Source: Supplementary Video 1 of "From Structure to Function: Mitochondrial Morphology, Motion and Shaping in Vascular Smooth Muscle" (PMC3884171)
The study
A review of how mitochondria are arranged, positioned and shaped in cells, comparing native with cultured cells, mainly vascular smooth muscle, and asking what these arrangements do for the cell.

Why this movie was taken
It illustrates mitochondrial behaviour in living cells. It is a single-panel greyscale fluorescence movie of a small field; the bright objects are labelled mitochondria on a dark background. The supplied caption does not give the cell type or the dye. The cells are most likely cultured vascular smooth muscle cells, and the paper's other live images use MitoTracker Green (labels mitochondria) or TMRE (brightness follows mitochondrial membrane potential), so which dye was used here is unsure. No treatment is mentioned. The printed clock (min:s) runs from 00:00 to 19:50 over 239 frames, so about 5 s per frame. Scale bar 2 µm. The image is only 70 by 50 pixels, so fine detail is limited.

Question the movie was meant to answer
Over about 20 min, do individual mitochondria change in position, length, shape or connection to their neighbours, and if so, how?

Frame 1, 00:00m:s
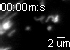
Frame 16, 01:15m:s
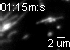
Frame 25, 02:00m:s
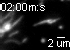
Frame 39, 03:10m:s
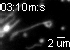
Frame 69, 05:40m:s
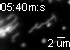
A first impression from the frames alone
An early lasting fusion may have been missed: two neighbours later behave as one filament. Seen: at 00:00 a wavy filament and a hooked mitochondrion are separated by a faint gap. They meet by 00:10–00:25 and form one straight complex by 01:15. From 02:50 one smooth shaft is pulled as a unit, and at 08:30 it is a single uniform contour of about 8 µm, beside a rod of about 2 µm. No piece the size of the original filament is seen leaving. Inference: this weakens the earlier 'slid alongside' reading and the summary's view that no lasting fusion occurred. Two mitochondria lying side by side should have come apart when stretched to nearly twice their length. The alternative is that they were already joined at 00:00 by a dim or out-of-focus stretch.

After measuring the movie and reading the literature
Two mitochondria meet; lasting merger is not shown
In one pair, two neighbouring mitochondria meet in the first seconds and move together for about eight minutes, but a piece about as bright as the smaller one then comes off, so a lasting merger is neither needed nor proved.

This movie cannot decide whether the two mitochondria fused. That needs matrix exchange, depth imaging or earlier frames, and my attempt to follow the smaller one through the clump failed. What can be tested is the first reader's argument, for this one pair.

At the start a short wavy mitochondrion lies just left of a coiled, hooked one. The first reader proposed that they fused and stayed fused, because they later moved as one long filament and nothing the size of the wavy one was seen leaving.

The meeting is real. The darkest point between them brightens from 26 to 63 grey levels over 15 s and they then move as one complex. But those dips equal empty gaps of only about 0.7 down to 0.2 µm, the limit of this movie. A faint tail in frame 1 points from the filament to the hook, so they may already have been joined.

The premise about leaving fails. At 08:15-08:20 a rod separates from the right end. In 25 of 25 frames it is isolated, and its mean signal is 0.82-0.98 of the filament's, depending on threshold. The hook, minus a small ball that appears beside it, holds about 8,200 units; the later 9.6-10.0 µm shaft holds 7,200-8,600. The hook alone could supply the shaft. The paper cites this movie for lengthening 'quite distinct from fusion'.

Nor was the complex always one thread. Three or more free ends appear in 9-13 of 25 frames before the split, against 1-2 of 16 control frames. That means a branch or a second body lying across it. Where the complex stands clear of its neighbours, no filament-sized loss is seen, and the same measure does detect a ball-sized piece leaving.

Several results weaken my reading. A random break would match the filament's size in 9-20% of cases. The rod is slightly dimmer than the filament and leaves from the opposite side. A reference ball dims by up to a fifth early on.

I infer temporary tangling or temporary joining (about 45%), with lasting fusion about 30% and one mitochondrion from the start about 25%. The other movie showed no lasting meeting in 32 of 210 frames, and none of the five figures shows the event. Fusion followed by fission is already counted, with a three-dimensional check, in HeLa and MEF cells (PMC3359327); nothing of substance here is new.

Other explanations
(1) Lasting fusion, the rod being a different fission product: about 30%. For: continuous wavy contour by frames 3-4, common motion, smooth shaft later, rod on the far side from where the filament entered. Against: its main premise (nothing filament-sized leaves) is false; the hook alone holds enough signal for the shaft. Extra free ends exclude only a single unbranched thread.
(2) Already one mitochondrion at 00:00 with a dim or out-of-focus stretch: about 25%. For: dim tail of 25-28 levels towards the hook in frame 1; path continuous 5 s later. Against: path minimum is under a third of the left peak, which an empty gap also gives; no earlier frame and no z-stack.
(3) Artefact (splicing, saturation): under 3%. Frames distinct, saturation negligible; modest bleaching or focus change early on does not create the rod.
Within the best reading, overlap without fusion and temporary 'kiss-and-run' fusion are about equally likely and cannot be separated here.

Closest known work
Nearest opened: PMC3359327 (passages) counts fusion-then-fission ('kiss and run') pairs in HeLa and MEF cells, checking contact with 3D reconstruction; paired events are frequent. Same kind of sequence; differs in cell type and in having the 3D check that this movie lacks. Nothing of substance is left as new. PMC3884171 (source, opened): same movie, extension and retraction without fusion plus fusion/fission in general, no analysis of this pair. Not opened, abstract openings only: PMC3986258 (does shape predict fission or fusion) and PMC3981180 (flashes spread between contiguous mitochondria without matrix protein exchange).

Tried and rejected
Search for a departing filament-sized piece before 08:05: none in the isolated stretches measured, only ball-sized gains and losses; frames 35-55 touch the bright cell mass and could be judged only by eye. Locating the second body in the hanging loop at frames 33-35 failed: box excess 4,269-4,677, over twice the filament. The side blob at frames 50-75 has excess 2,033-2,507, near filament size, but depends on an assumed shaft density and is not used as proof. Shaft sums at frames 103-106 are low because the left end lies against the cell mass; 108-110 are cleaner. Size match tested against random breaks: only weak support, 9-20% by chance.

